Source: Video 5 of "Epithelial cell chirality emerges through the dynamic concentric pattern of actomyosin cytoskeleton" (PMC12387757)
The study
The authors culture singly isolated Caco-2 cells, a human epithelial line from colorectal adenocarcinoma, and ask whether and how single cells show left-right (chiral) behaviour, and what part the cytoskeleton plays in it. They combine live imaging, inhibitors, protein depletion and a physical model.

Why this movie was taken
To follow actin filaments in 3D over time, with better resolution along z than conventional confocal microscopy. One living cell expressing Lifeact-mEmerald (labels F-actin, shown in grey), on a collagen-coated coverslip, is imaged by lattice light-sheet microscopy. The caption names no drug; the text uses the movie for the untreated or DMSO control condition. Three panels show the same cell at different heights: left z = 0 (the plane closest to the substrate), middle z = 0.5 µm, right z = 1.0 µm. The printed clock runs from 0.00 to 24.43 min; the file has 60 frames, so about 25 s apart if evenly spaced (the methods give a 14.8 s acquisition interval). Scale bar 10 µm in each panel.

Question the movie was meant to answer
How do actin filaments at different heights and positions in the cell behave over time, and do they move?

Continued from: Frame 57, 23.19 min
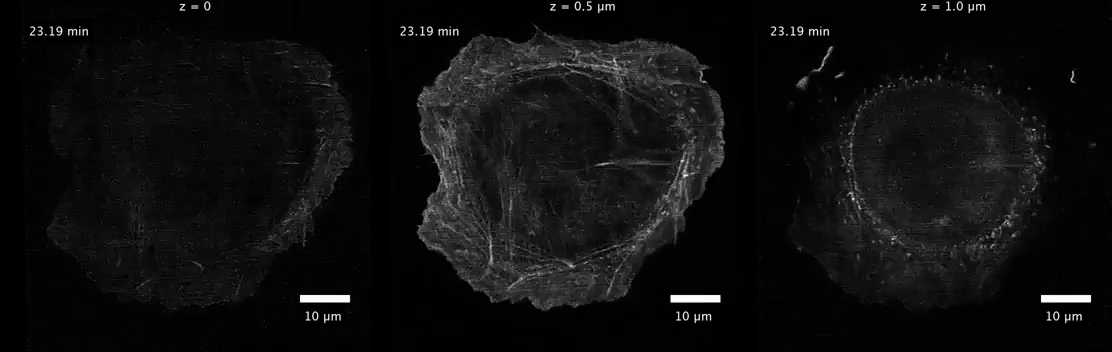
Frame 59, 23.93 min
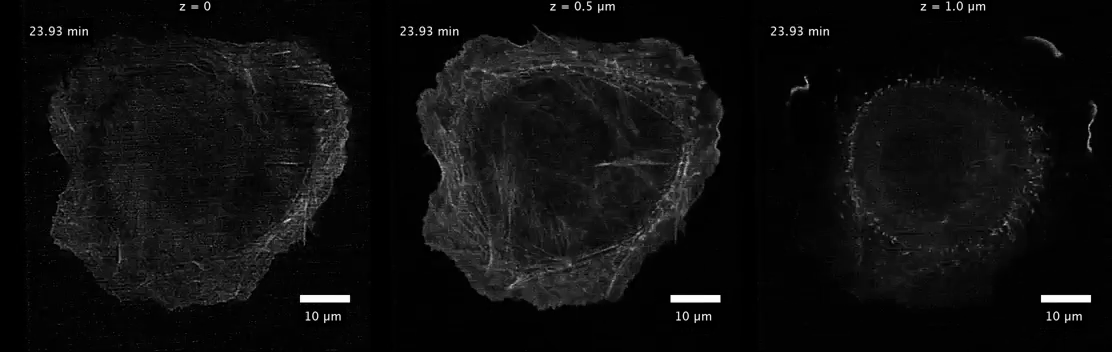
The cell now raises its right-hand edge in two long stretches while the left ruffle breaks down. At 1.0 µm, a spot on the right flank becomes a strip nearly 10 µm long within 30 s, and a separate arc appears at the upper right. Extension from one growing tip would have to be very fast, so membrane probably lifts along the whole stretch at once, with actin assembling at many sites or carried up with it. The edge there gains no ground. The upper-left strip fragments by 23.44 min, leaving a short hooked strip farther down the flank.

The left concavity holds, with neither recovery nor further retraction, so the inward pull has probably reached a balance. The forked stem's lower end and the opposite transverse bundle stay put, and no sideways sweep is resolved. As the lamella and bundles return at z = 0, the lamella fades at 1.0 µm, supporting a height shift behind the earlier dimming; the fan's fading at 0.5 µm therefore need not mean disassembly.

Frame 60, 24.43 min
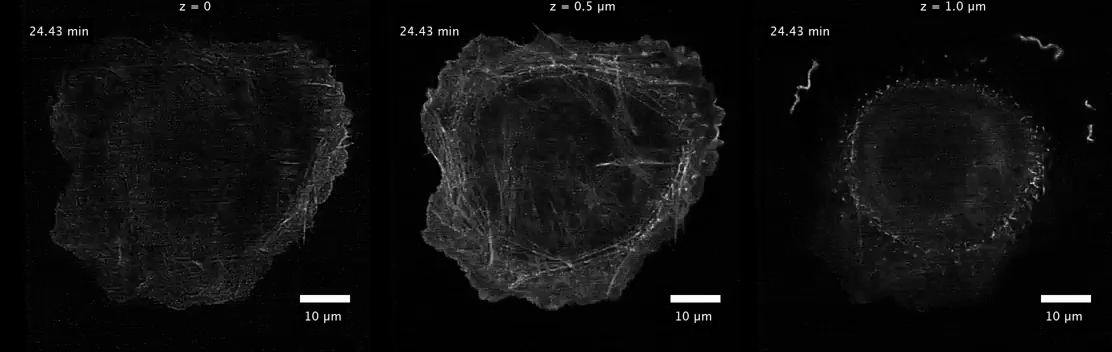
The cell ends as it began, with short-lived ruffles around an anchored bundle network. At 1.0 µm, the hooked left remnant becomes a jagged strip about 10 µm long as the right strip breaks into two spots. The upper-right arc lengthens slightly and buckles into a wave, as a free membrane fold with little adhesion probably would.

The oblique fan, the band beside the left concavity and the upper interior strands all sharpen at 0.5 µm while z = 0 dims. Such a shared, rapid change points to height or display rather than new assembly, and supports my view that the fan had not disassembled. The concavity persists, and the forked stem's lower end and transverse bundle's tip hold position.

Over 24 min, filaments both rearranged and moved, and the movement depended on height. Spots near the substrate showed almost no sideways drift, those at 0.5 µm moved mainly inward at about 0.1 µm/min, and the puncta ring at 1.0 µm drifted clockwise in this view at about 0.15 µm/min. The upper chords and the fan also turned clockwise in orientation. So this cell does show a sideways bias, strongest above its anchored base, though one cell cannot show that the direction is consistent.

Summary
The cell holds an anchored actin base while actin higher up moves sideways. Ruffles at 1.0 µm rise and break around the margin within tens of seconds, mostly locally; much of the left flank lifted together near 11 and 13.3 min. Branched assembly probably drives them. The middle of the left flank advanced by about 6 µm over the first 10 min, held, then from about 18.3 min lost nearly 5 µm, probably under tension.

The ring of puncta around the cell body at 1.0 µm drifts clockwise in this view for most of the movie, at about 0.15 µm/min (roughly 0.5° per min). At 0.5 µm, the oblique fan gathered at mid-length from 13.3 min and loosened from 18.3 min. The fan steepened from about 64° to 80° from the horizontal and the upper chords from about 6° to 36°, both clockwise in this view. Individual upper bundles can be followed moving inward at 0.2–0.3 µm/min, so their tilt is at least partly movement; fan strands shift less, so replacement probably contributes there. The node, thick segment and forked stem hardly moved.

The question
Largely answered for this cell: filaments move, and how depends on height. At z = 0, spots show almost no sideways drift (median 0.01 µm/min) and bundle ends hold (0.00, 12.09, 24.43 min), which also argues against stage rotation. At 0.5 µm, spots move mainly inward at about 0.1 µm/min with a weak clockwise component, and chords turn clockwise (0.00, 12.09, 24.43 min). At 1.0 µm, the puncta ring moves clockwise, about 70% of followed puncta going that way, most strongly along the left and upper-left of the cell body. In another untreated cell of this study the nucleus also turned clockwise, by roughly 110° in 90 min. In other work, non-keratinocyte epithelial cells on adhesive islands kept circular actin without chiral swirling, whereas fibroblast actin swirled counter-clockwise and carried the nucleus along (PMC6432717). What drives the ring is not shown here, since myosin and adhesions are unlabelled, and one cell cannot establish a consistent handedness.

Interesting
1. The ring turns over a base that does not. Myosin II pulling on cortical actin, with drag from adhesions only near the substrate, could produce this; so could flow carried from above. I am fairly sure of the movement, much less of the cause. Co-imaging myosin II and tracking the ring before and after acute myosin or formin inhibition would test it.

2. An interior transverse bundle emerges where meshwork appeared at 4.19 min, is recognisable from about 8.5 min and remains at 24.43, its inner tip fixed. Meshwork may condense into an anchored bundle beneath the cell body. Persistence is fairly certain; origin and anchorage are not. Co-imaging paxillin and myosin II, with photobleached marks on the bundle, would test this.

3. The fan's gathering reversed after about 5 min. Temporary crosslinking or a local contraction pulse could explain it, as could overlapping or replaced bundles. Confidence in the mechanism is low. Tagged myosin II and α-actinin with laser cutting would separate these explanations.

